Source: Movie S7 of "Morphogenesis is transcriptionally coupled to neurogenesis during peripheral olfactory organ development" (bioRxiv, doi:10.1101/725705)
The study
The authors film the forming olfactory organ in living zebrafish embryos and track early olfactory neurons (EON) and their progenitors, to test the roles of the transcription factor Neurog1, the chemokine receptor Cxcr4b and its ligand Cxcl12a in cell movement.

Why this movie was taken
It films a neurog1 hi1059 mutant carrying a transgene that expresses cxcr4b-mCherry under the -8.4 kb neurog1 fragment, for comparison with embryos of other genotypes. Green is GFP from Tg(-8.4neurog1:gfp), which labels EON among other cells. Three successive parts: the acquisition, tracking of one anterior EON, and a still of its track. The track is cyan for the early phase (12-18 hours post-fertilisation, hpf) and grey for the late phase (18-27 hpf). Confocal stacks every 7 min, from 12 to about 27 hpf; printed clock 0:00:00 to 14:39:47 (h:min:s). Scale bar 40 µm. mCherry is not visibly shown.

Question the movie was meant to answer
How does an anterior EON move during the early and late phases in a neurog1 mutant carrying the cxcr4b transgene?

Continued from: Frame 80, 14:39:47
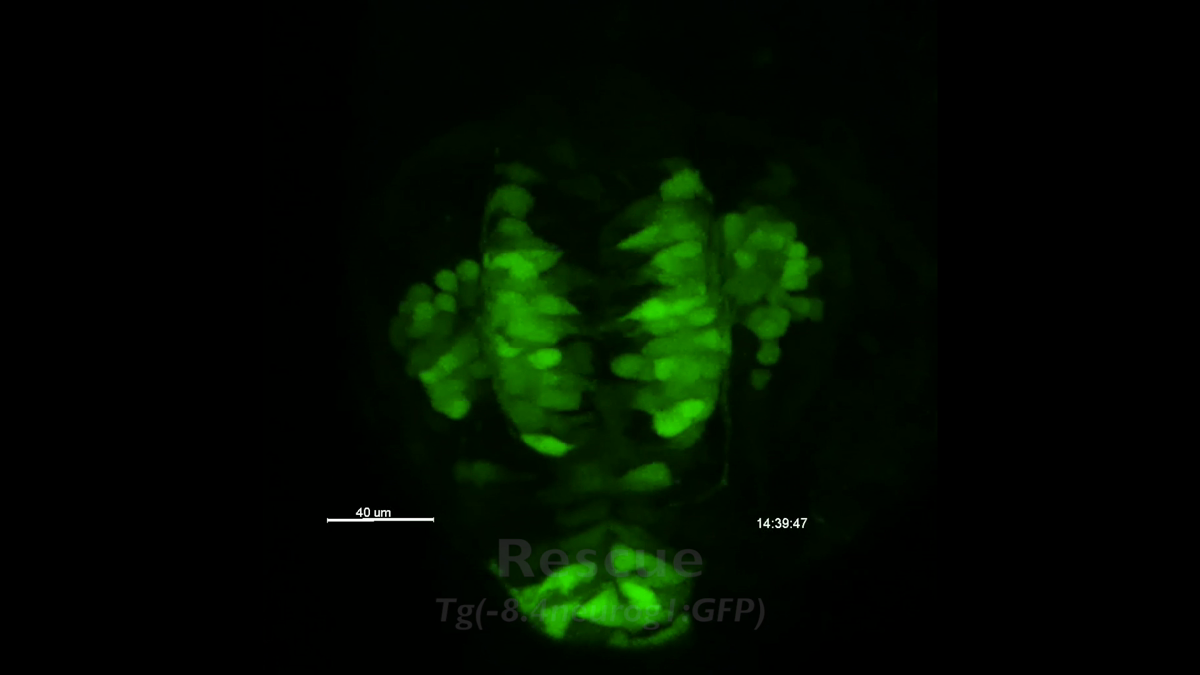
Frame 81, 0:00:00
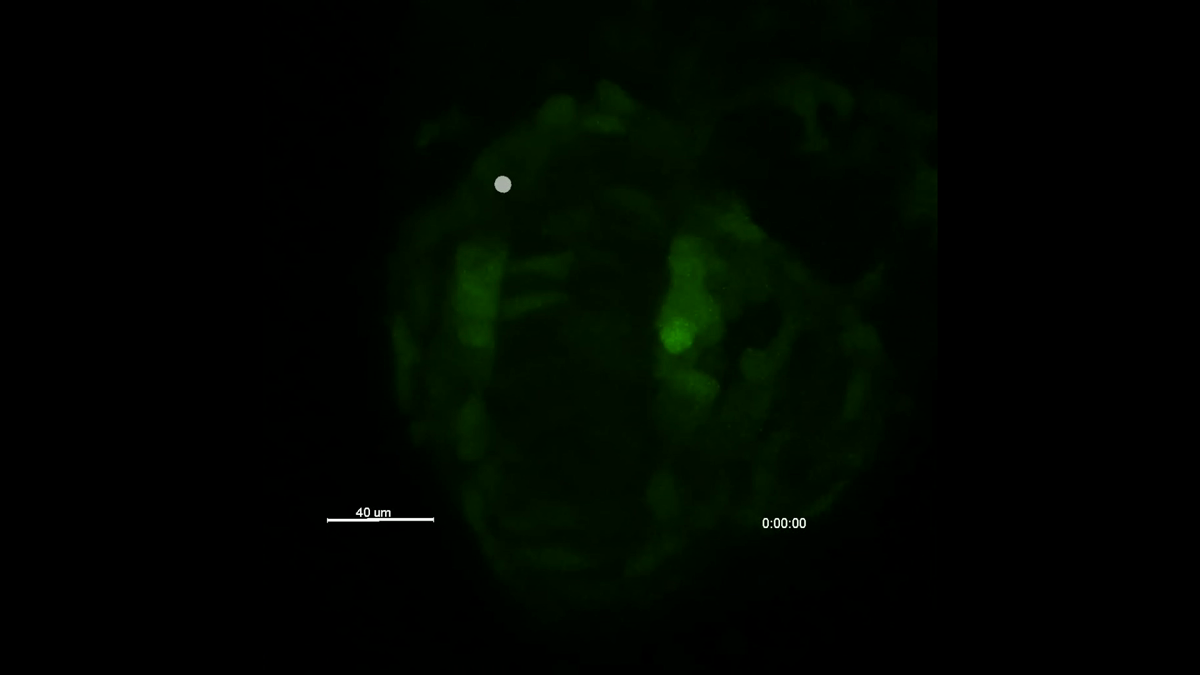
The apparent loss of GFP and of compact clusters is not biological. The film has restarted at about 12 hpf, before convergence, now with one anterior EON marked for tracking. Set against the 27 hpf endpoint, this restart shows how much the placodes changed: reporter expression is still weak and the GFP-positive cells lie in loose bands.

The marked cell lies roughly 25 µm beyond the near end of the main GFP-positive part of its band, on the side whose group became compact first. Since it was chosen as an anterior EON, its position supports the axis I had only presumed. Almost no GFP stands out beneath the marker, so the cell was probably identified by tracing it back from a later, brighter stage. Its neuronal identity therefore rests on its later history.

If Cxcr4b restores guidance, this cell should travel steadily posteriorly toward the forming cluster during the early phase. It has no displacement yet, so guidance is still untested.

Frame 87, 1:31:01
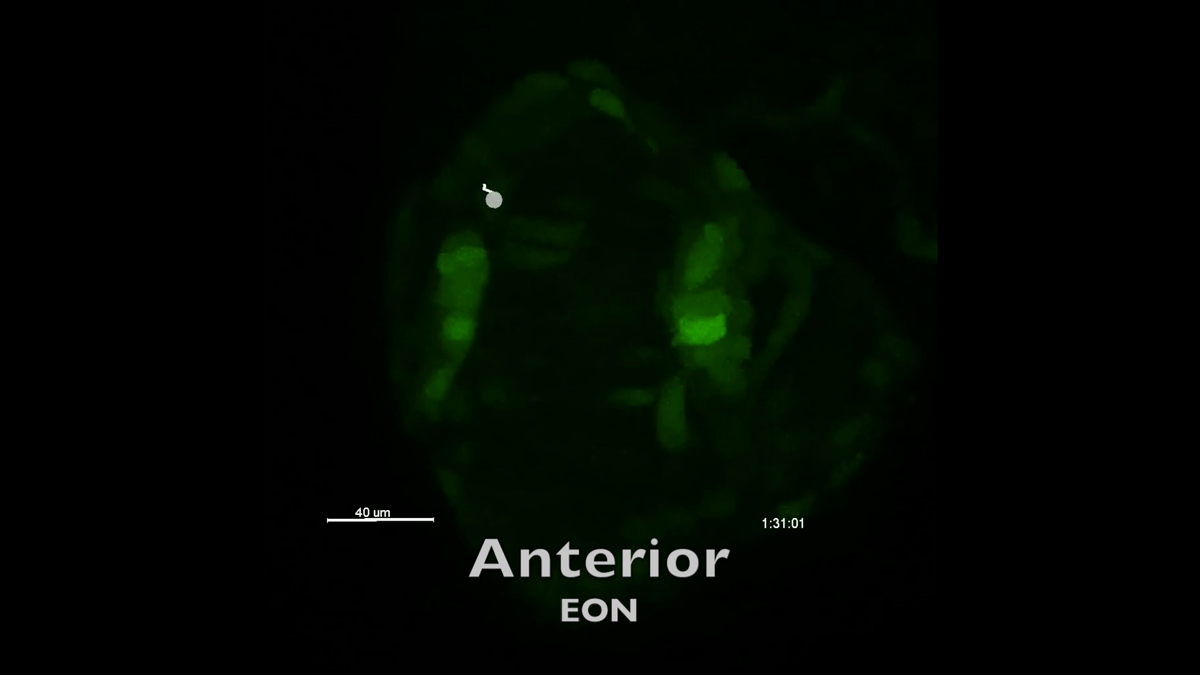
The tracked anterior EON makes little headway at first, then starts moving posteriorly. During the first hour it shifts about 7 µm sideways, away from the midline, with almost no posterior progress. The GFP-positive band beside it moves outward by about 4 µm while the opposite band moves outward the other way, so spreading of the whole tissue, not a simple head drift, probably accounts for much of this. The anterior head margin meanwhile advances about 7 µm anteriorly, so merely holding position already brings the cell back relative to its surroundings. Between 1:00 and 1:31 the cell turns and travels about 5 µm posteriorly and 3 µm back toward the midline. Its gap to the forming group narrows from roughly 20 to 14 µm, so it is genuinely approaching its neighbours. The turn could mark the onset of directed crawling, perhaps guided through Cxcr4b, but one short step cannot show persistence, and receptor activity is not visible.

The confirmed axis also corrects my uncertainty about the cell that advanced about 24 µm in the opposite band: it approaches from the posterior end, so it is not an anterior EON, and cells seem to converge from both ends.

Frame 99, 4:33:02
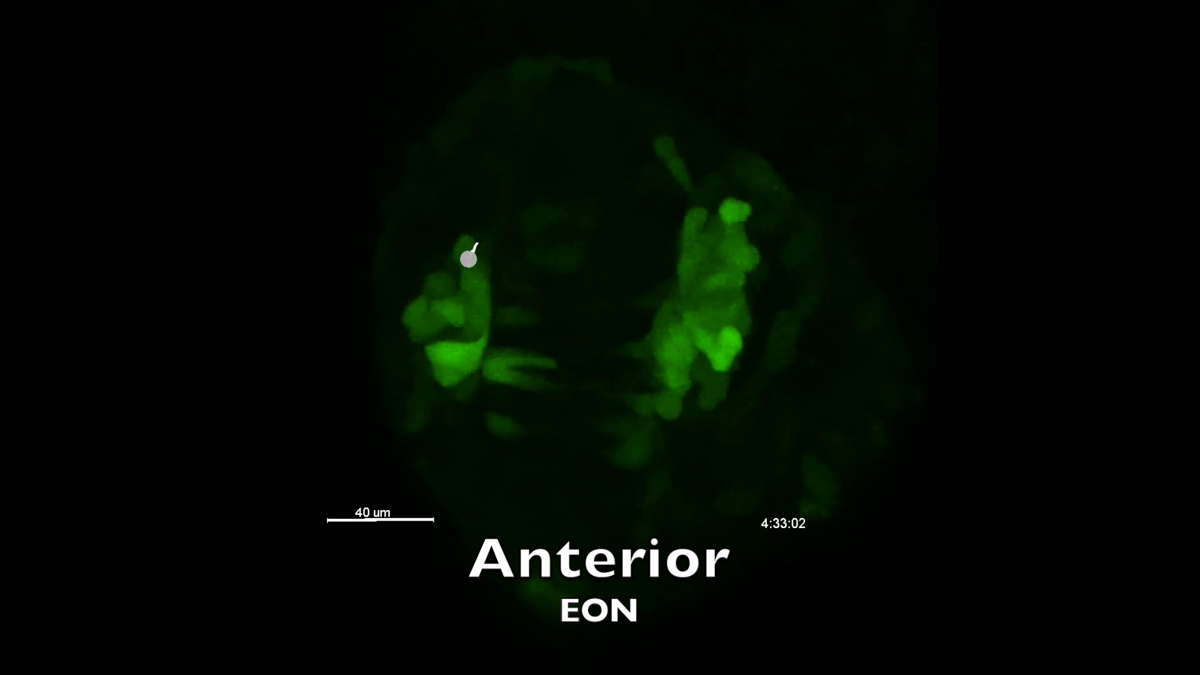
The tracked anterior EON now makes sustained posterior progress and reaches its group. It gains about 22 µm posteriorly in three hours, advancing in bouts: the clearest fall around 2:01-2:31, 3:02-3:32 and 4:02-4:33, with little or no gain between them. The midline-directed part of its earlier turn does not last, since it is back outward by 2:01. Weakly GFP-positive forebrain cells beside its path hardly shift posteriorly while it passes them, and the anterior head margin moves about 6-11 µm the opposite way, so whole-head drift cannot explain the movement. A bright cell deeper in its group moves about 10 µm the same way, however, so collective placodal movement probably contributes alongside crawling.

GFP at the marked cell stands above its surroundings from about 1:31 and roughly doubles between 2:01 and 4:02, supporting the cell's identity. By 4:02 the marked cell caps a column of cells along the forebrain boundary, where adhesion may help hold it.

Across the midline, the spindle-shaped cell also heads posteriorly, so it is probably an anterior EON too. Such directed movement is consistent with Cxcr4b rescue but needs comparison with mutants lacking the transgene.

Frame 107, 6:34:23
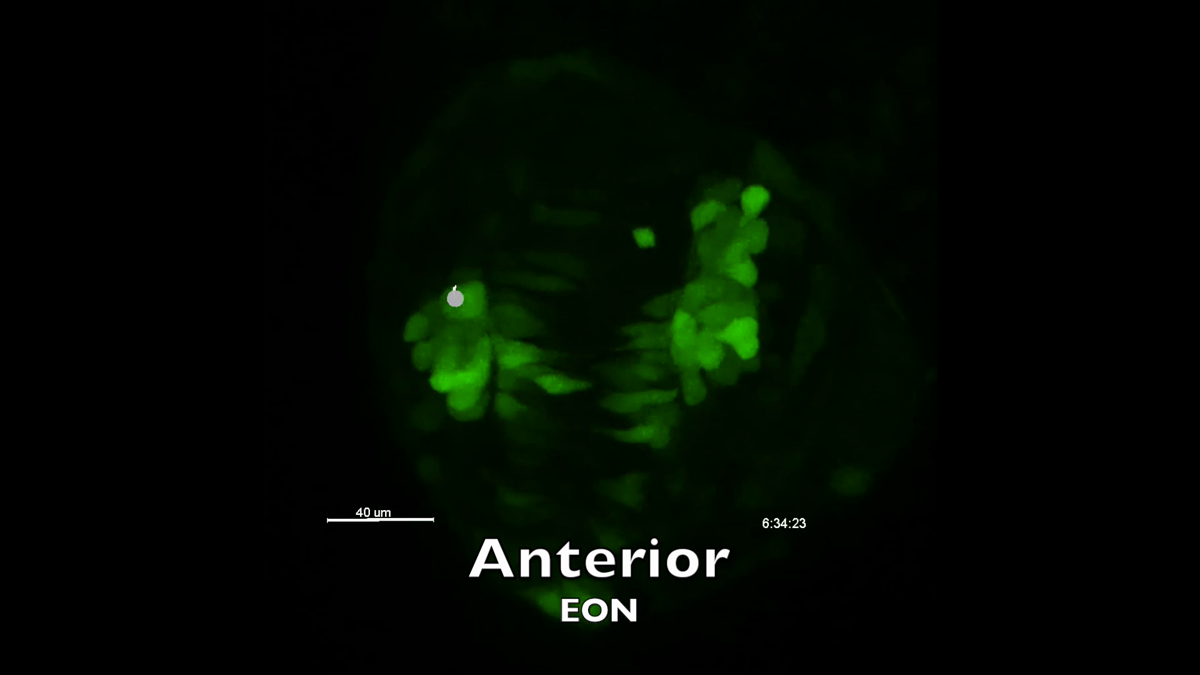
The tracked anterior EON keeps travelling posteriorly to the end of the early phase, increasingly as part of its group. It gains about 15 µm in two hours, in steps of 4-5 µm per half hour, with a slower spell around 5:03-5:33 when it shifts outward instead. The bright cell deeper in the group also moves about 8 µm posteriorly. Neighbouring forebrain cells show no matching shift, so the group is probably sliding along the brain rather than being carried with it.

The marked cell closes on that bright cell by only about 6 µm, so its own crawling or packing explains less of its progress than before, and adhesion may now couple it to its neighbours. This tempers my earlier emphasis on individual crawling in this group's rounding. By 6:34 the cell sits beside a brighter neighbour along the boundary instead of capping the column.

Movement continues past 18 hpf without an abrupt stop. Directional persistence fits rescue, but collective transport could also produce it, so the control remains essential.

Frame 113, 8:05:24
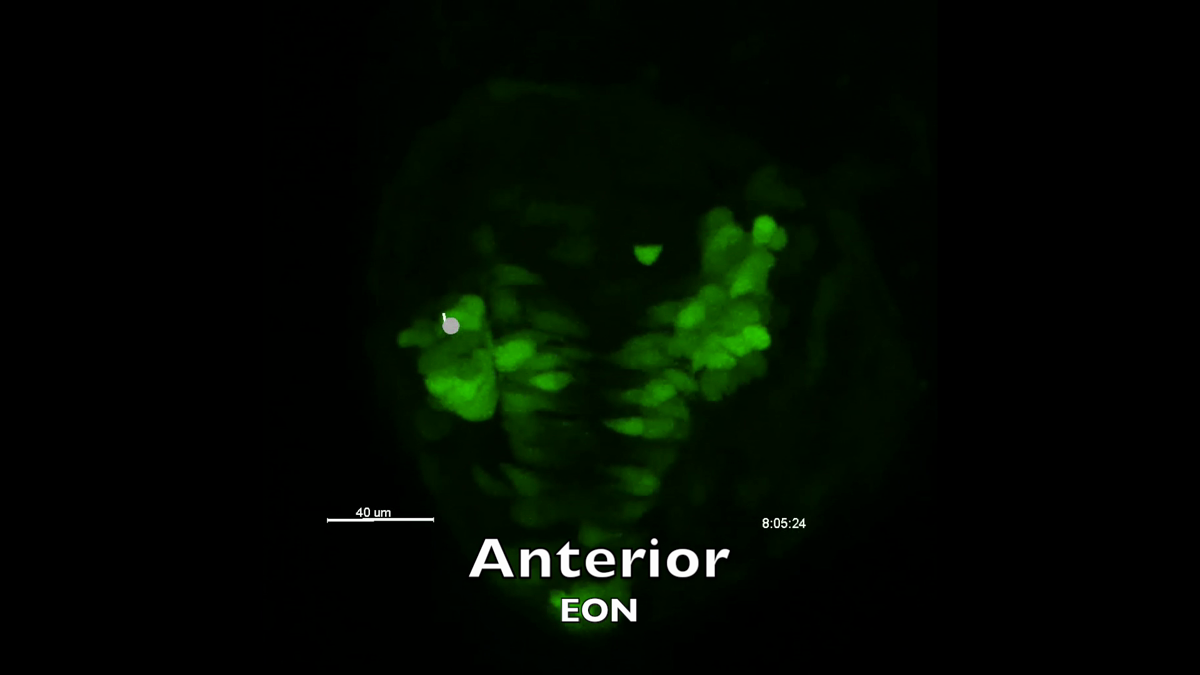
The tracked anterior EON does not stop at the start of the late phase. It gains about 10 µm posteriorly in 91 minutes, close to its early pace, in uneven steps of roughly 3, 4.5 and 3 µm. Sideways it drifts outward until 7:35, then swings back, so it is probably being jostled by its neighbours.

The posterior end of its group stays nearly still while its anterior end draws in about 6 µm, so the group shortens. The marked cell closes on the deeper bright cell by roughly 8 µm and slips past its brighter neighbour, which suggests internal packing, through crawling or cell exchange, more than the collective sliding I emphasised last time.

Part of the gain may be passive: the lone midline cell shifts about 5 µm and the anterior head margin about 7-8 µm the same way, while the forebrain cells beside the group barely shift. Late movement therefore cannot be credited to Cxcr4b alone.

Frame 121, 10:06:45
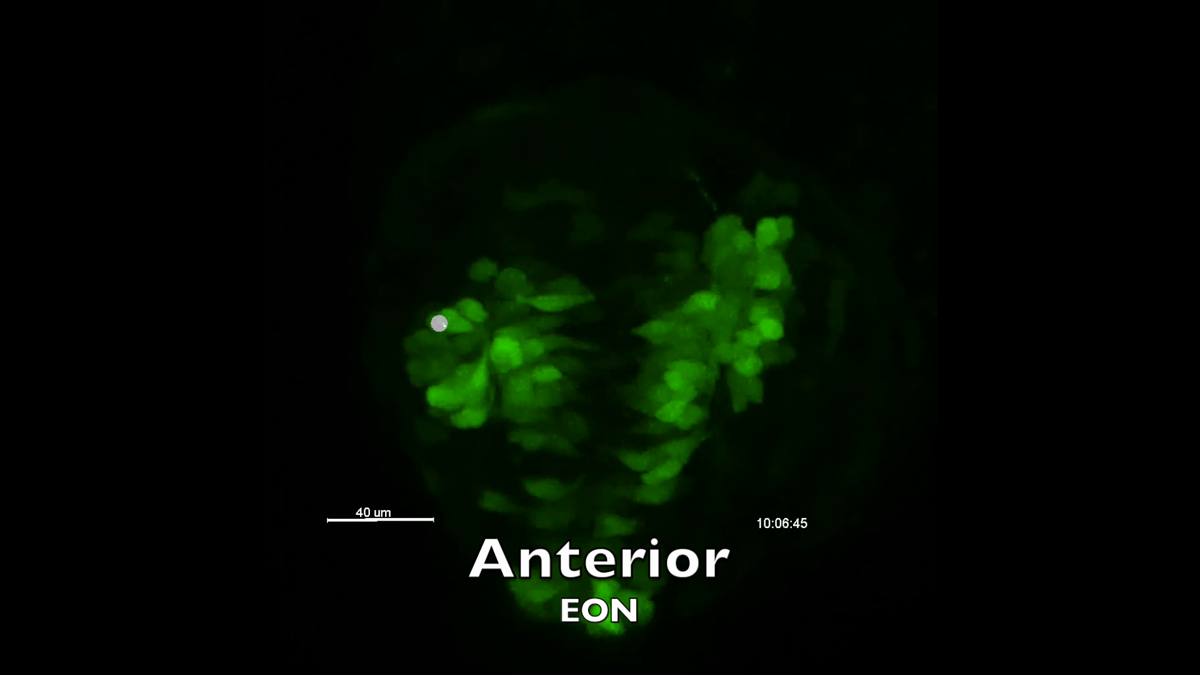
The tracked anterior EON stops advancing, so the late-phase slowdown comes roughly two hours after the 18 hpf boundary rather than at it. It barely moves until 8:35, edges about 1 µm posteriorly by 9:06, then steps about 3 µm outward and 3 µm back anteriorly by 9:36, and stays close to there. Net posterior gain over two hours is slightly negative, against about 10 µm in the previous 91 minutes. The anterior head margin keeps shifting posteriorly by about 8 µm, so the cell is no longer carried with it; it has probably settled by adhesion in an already compact group.

The group itself stays near 47-50 µm long while its cells become more distinct, and a bright posterior cell tapers along the forebrain boundary, perhaps polarising as a neuron. A faint cell ahead of the group approaches by about 11 µm until 9:06, then stalls; it could be a late anterior EON, although head drift contributes.

Stopping after arrival fits restored guidance, but crowding alone could also cause it.

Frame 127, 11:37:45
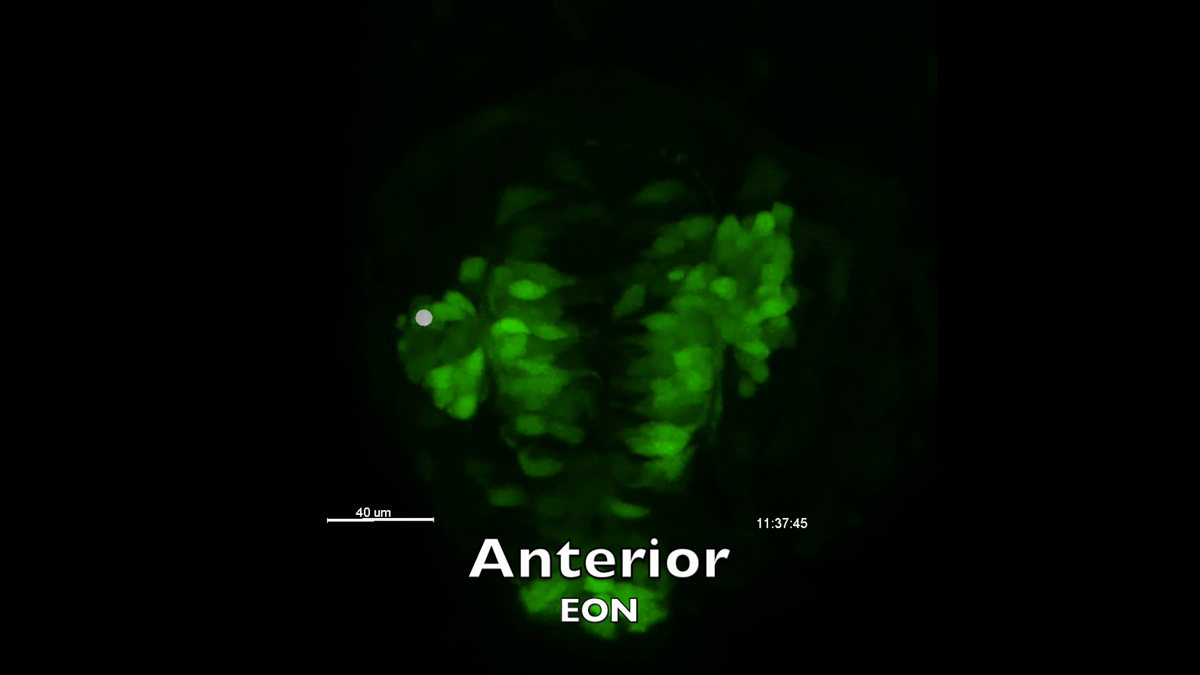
The tracked anterior EON is now moving away from the brain rather than posteriorly, so my view that it had settled needs correcting. It shifts about 6 µm outward, nearly all by 11:07, then about 2 µm anteriorly, adding to the outward step after 9:06. Its tapered neighbours move about 5 µm outward with it and the group's ends about 3 µm, while the adjacent forebrain edge stays put, so this is not simply field drift.

In other zebrafish embryos, cells from the ends of the placode follow just such a two-phase path, converging along the brain and then moving laterally away from it. Convergence is active, whereas the lateral step is largely passive, and cell bodies draw out axons whose tips stay attached near the brain (PMC5561127). The marked cell's neighbours, tapering toward the forebrain boundary, suit that model, but no axon from the tracked cell is resolved, and local packing could also push it outward.

In the forebrain, a tapered cell's body appears to shift about 10 µm outward, fastest after 11:07, probably by basal nuclear migration. This lateral phase does not by itself test Cxcr4b.

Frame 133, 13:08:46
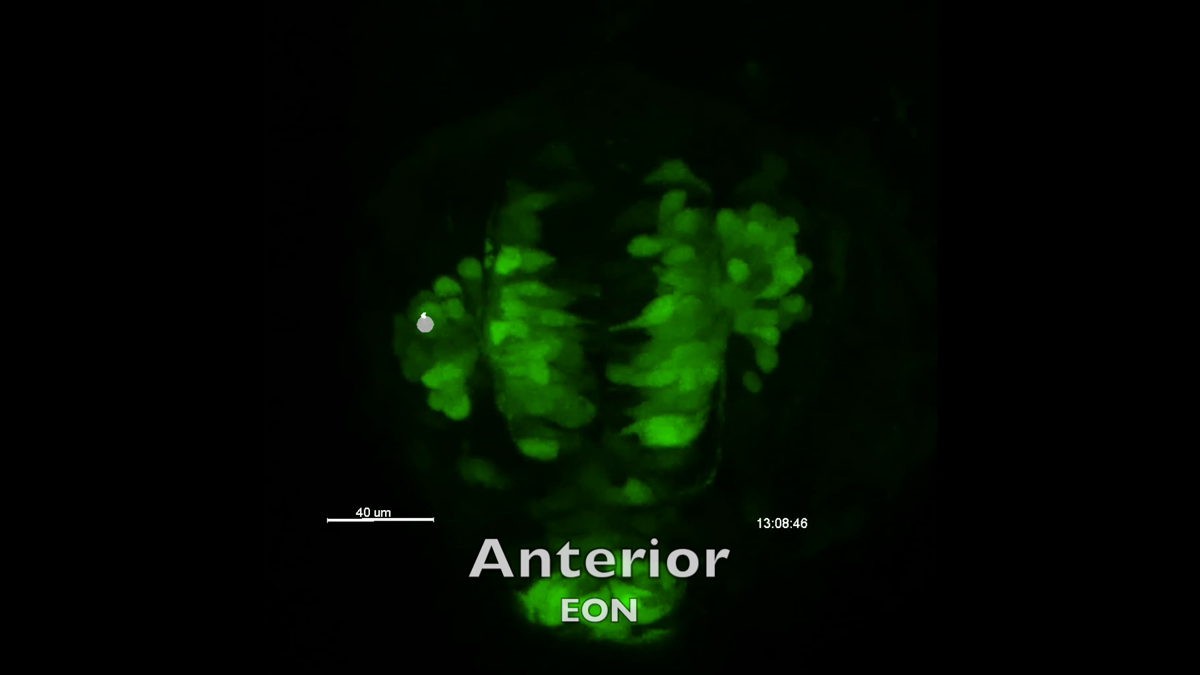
The tracked anterior EON has settled again, so the outward movement I described did not continue. It shifts about 2 µm toward the brain and anteriorly by 12:08, returns by 12:38, then edges roughly 2-3 µm posteriorly. Net gain over 91 minutes is only about 2 µm, which looks like jostling within a packed group rather than migration.

Around it, the group keeps its length but its cells round up and sit around a dimmer middle. Its bright posterior cells lose much of their taper toward the forebrain, which weakens my polarisation reading and leaves retrograde axon extension unsupported for this cell.

Meanwhile, distinct anterior forebrain cells on both sides shift about 10-20 µm anteriorly and somewhat outward, while more posterior ones move much less. In other embryos, neurog1:GFP-positive forebrain cells move anteriorly while the placode coalesces (PMC11666240), so this is probably brain morphogenesis, though head tilt may contribute. The tracked cell does not follow, so its group is probably mechanically separate from the brain. Stable position fits completed convergence, but does not isolate Cxcr4b's contribution.

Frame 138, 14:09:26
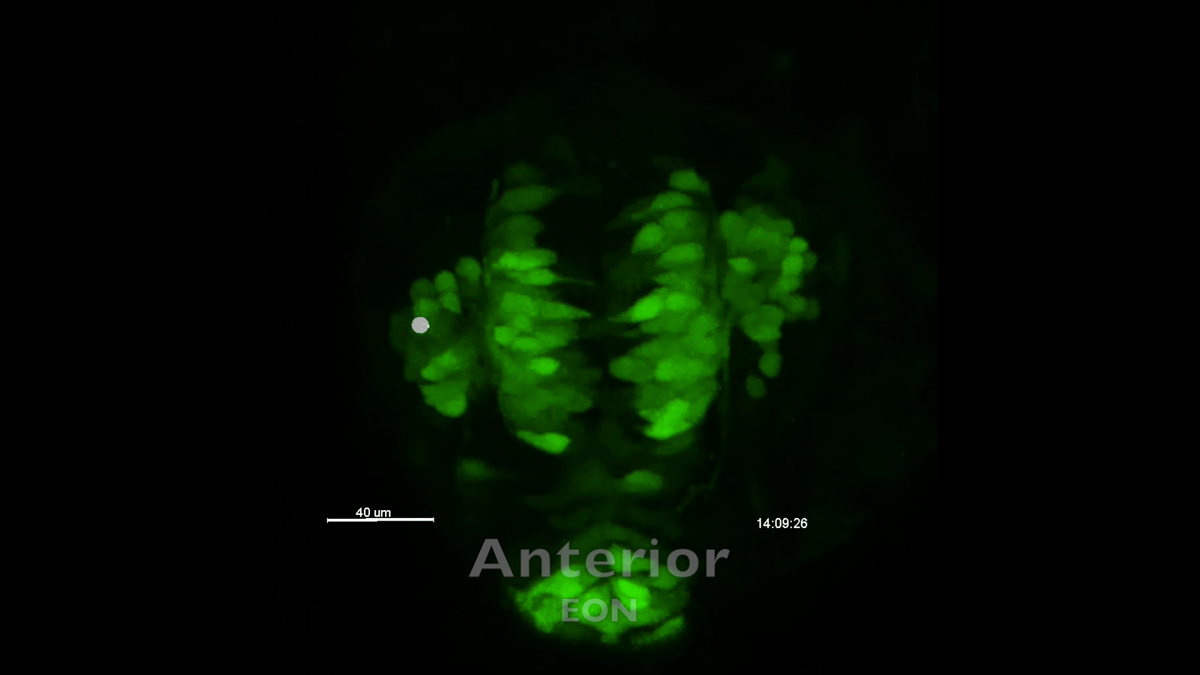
The tracked anterior EON stays within its compact group to the end of this interval, so its late phase has no sustained posterior migration. It moves about 1 µm toward the brain by 13:39, then roughly 3 µm outward by 14:09, with almost no posterior gain. The group keeps its length and place, so this is probably local jostling. A stable endpoint fits completed convergence, but crowding and adhesion could maintain it without Cxcr4b.

Wiring continues along the opposite forebrain edge: the visible, beaded part of the process reaches farther round its bend toward the midline. A faint thread had already got about that far by 13:10, so the gain is mostly brightening or following growth along an existing path rather than new ground. That still suits an axon, although its parent cell is unidentified.

In the forebrain, a bright posterior cell loses its midline-directed taper by 13:39 and becomes compact, perhaps by apical detachment, although part of it may have left the imaged depth. More anterior cells become distinct with clear tapers, but the earlier anterior shift does not continue.

